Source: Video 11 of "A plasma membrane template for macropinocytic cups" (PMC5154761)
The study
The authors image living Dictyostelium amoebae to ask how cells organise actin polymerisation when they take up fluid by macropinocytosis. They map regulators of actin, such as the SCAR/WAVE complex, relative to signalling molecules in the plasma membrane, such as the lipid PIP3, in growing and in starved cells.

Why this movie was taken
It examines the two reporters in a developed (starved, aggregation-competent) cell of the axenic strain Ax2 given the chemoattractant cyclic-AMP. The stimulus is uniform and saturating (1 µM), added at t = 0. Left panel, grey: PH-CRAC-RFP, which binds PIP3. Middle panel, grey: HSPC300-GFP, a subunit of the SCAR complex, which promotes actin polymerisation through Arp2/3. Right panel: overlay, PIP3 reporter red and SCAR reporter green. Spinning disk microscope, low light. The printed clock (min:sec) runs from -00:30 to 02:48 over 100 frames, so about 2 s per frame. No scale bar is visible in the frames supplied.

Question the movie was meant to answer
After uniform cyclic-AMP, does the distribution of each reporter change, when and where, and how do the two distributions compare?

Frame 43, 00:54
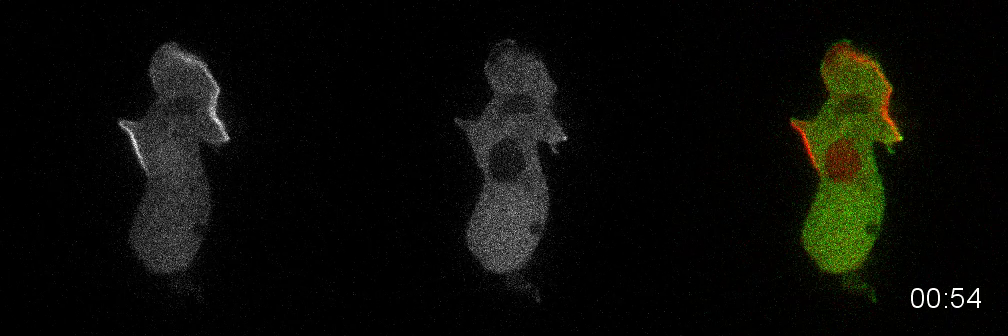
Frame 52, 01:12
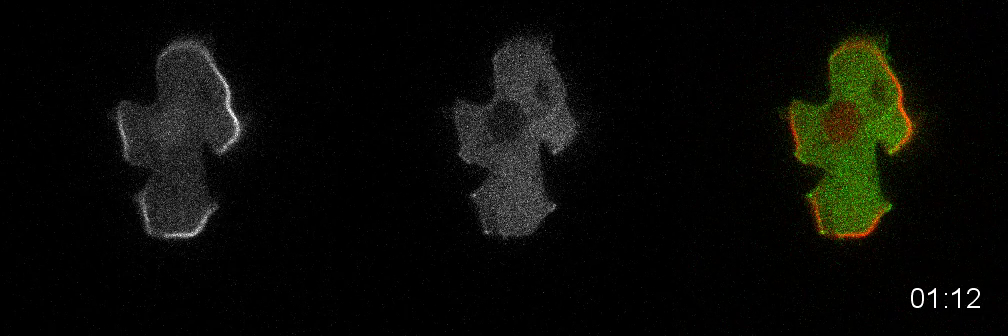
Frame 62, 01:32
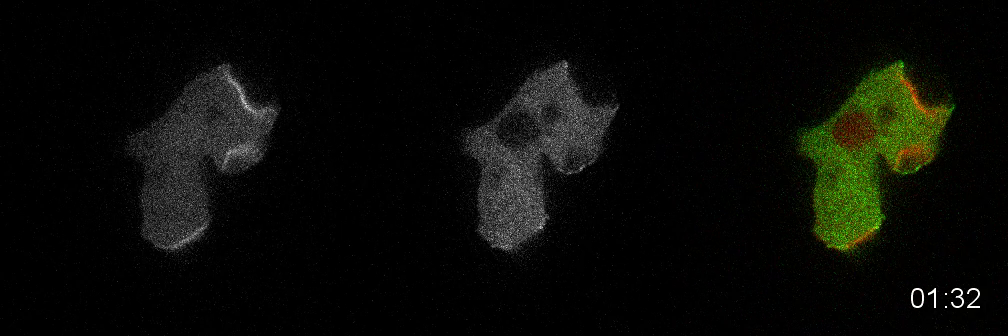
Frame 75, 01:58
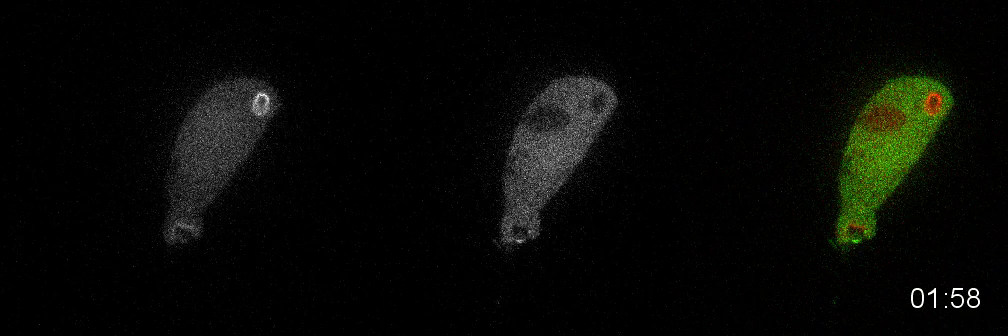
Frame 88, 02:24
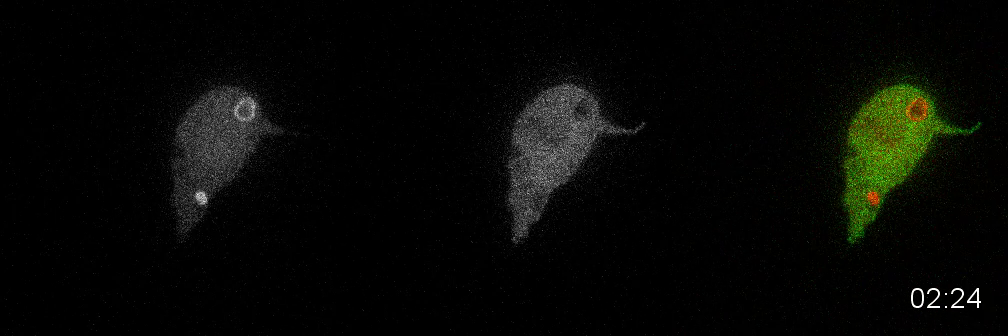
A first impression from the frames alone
SCAR-bearing walls of both cups extend beyond the PIP3-lined floor. Seen: at 01:40-01:50 PIP3 forms the floor or lower U of each cup, while thin SCAR-positive walls continue well past it around space lacking both cytosolic probes. A simple cup with PIP3 up to a SCAR lip would put the two next to each other. Inference: the wall may outgrow the PIP3 domain, with only the PIP3 membrane becoming the vesicle; the upper PIP3 floor then folds into the closed ring. Unequal plane height or weak signal from thin walls could also hide PIP3.

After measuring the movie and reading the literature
Slice through SCAR rim of closing drinking cups
In one optical slice through one cell, SCAR, which promotes actin growth, marks a line beyond the PIP3-lined floor of two cups; a growing cell shows the same at two closures and faint PIP3 fills the gap, so the line is most likely the known SCAR rim cut by the slice, though no image stack exists to prove it.

Do cup walls outgrow the PIP3 patch, so that only the patch is swallowed, or does a flat slice make a normal cup look that way? First the limit: this is one cell, two cups, one focal plane. The deciding test, PIP3 along the wall in a volume, cannot be run.

The picture is real in 2 of 2 cups. In frames 64-68 each has a crisp SCAR line on the far side of a dark space with PIP3 on its floor. On that line SCAR is 0.5-0.8 of cytosol and the PIP3 reporter 0.2-0.3; the upper floor is near 3. Registration and simultaneous two-camera recording argue against a colour lag.

The space is not empty. Its red haze exceeds all 11 distance-matched samples from open patches in 7 of 8 cup-frames; the exception is the lower cup at frame 69. The excess is redder than cytosol in 7 of 8, the exception being the upper cup at frame 66 (0.98). I infer PIP3-bearing wall just out of the plane. Blur from the floor adds to the haze, and open patches with a ruffle nearby come close to it.

The same sequence is seen in one growing cell, Video 10, at 2 of 2 closures examined: SCAR crosses the mouth first and a closed PIP3 ring follows (frames 147-151, measured; 200-203, by eye). Rotating 3D views show PIP3 bowls edged by thin SCAR rings. A tilted slice through such a bowl would give this image.

The first reader also expected the floor to fold into the vesicle. The upper floor is about 70 px and the ring 48-62 px. That fits, but so does ordinary lip closure, so it does not discriminate. The lower cup differs: PIP3 fades, the SCAR crescent leaves and only a small compartment forms. There, a bare wall or lost PIP3 stays possible.

The source paper already says SCAR rings these cAMP-induced patches and 73% of 103 close; Fig 5H shows this cell with both cups, including the lower crescent, at 112 s. The nearest later paper, PMC7614961, places the PIP3 boundary just inside the lip, with PIP3 highest at the base and nearly all of the domain taken up in lip closure. What is left is only the same measurement in starved, stimulated cells.

Verdict: observation confirmed, with the space corrected to hazy. The wall-outgrowth reading is not supported, though not excluded. A slice through the known SCAR rim is best: about 80% for the upper cup, 60% for the lower.

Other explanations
1. Wall outgrows the PIP3 domain, and only PIP3 membrane becomes vesicle (first reader). For: no PIP3 above haze on a crisp SCAR line in 2 of 2 cups; upper ring is no longer than the floor. Against: red-rich haze spans the gap (7 of 8); ring-versus-floor is a 2D length and ordinary lip closure predicts it too. About 10% upper, 15% lower.
2. Too little red signal from thin walls. For: thin structures read 0.26-0.40 in red. Against: a membrane label at floor density should show in focus however thin the wall. Oblique sheets remain possible; about 10%, overlapping the best explanation.
3. PIP3 faded from the wall before closure. For: lower floor peak falls 2.3 to 1.6, frames 62-69. Against: upper floor stays near 3. About 20% in the lower cup, under 5% in the upper.
4. Bleb with old cortex left behind. Against: the space holds far less probe than cytosol (0.1-0.3). Under 3%.
5. Channel delay or misregistration. Against: checks. Under 2%.

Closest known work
Nearest: PMC7614961 (opened, passages and one section). Light-sheet 3D of cups in Ax2 in simple medium: PIP3 boundary just inside the lip, PIP3 highest at the base, F-actin scaffold extends beyond the rim, Scar/WAVE at the lip through closure, lip closure takes nearly all the PIP3 domain, whose area holds steady or falls slightly. Left over: whether the same holds in starved, cAMP-stimulated cells; not in the passages read.
PMC5154761 (source, opened): SCAR ring round PIP3 cups, including this cell; says nothing about the gap.
PMC7616836 (opened, passages): review, same scheme of lip and base closure.
PMC7416115 (opened, passages): protrusive SCAR rim separate from PIP3 interior; gap not measured in the passages read.
PMC8355319, PMC2851664, PMC8479871, PMC5813501: search results only, not opened.

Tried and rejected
Floor length versus vesicle ring was rejected as a test: 2D, threshold dependent, and integrated PIP3 excess is not conserved (505 at frame 66, 357 at 69, 639 at 73). Polar lumen values for the lower cup at 69-71 mix crescent and haze. The first haze control was replaced by a distance-matched one, which leaves out the ruffle-affected frames 56-57. Video 14 was unusable. Volume imaging, the deciding test, cannot be run.

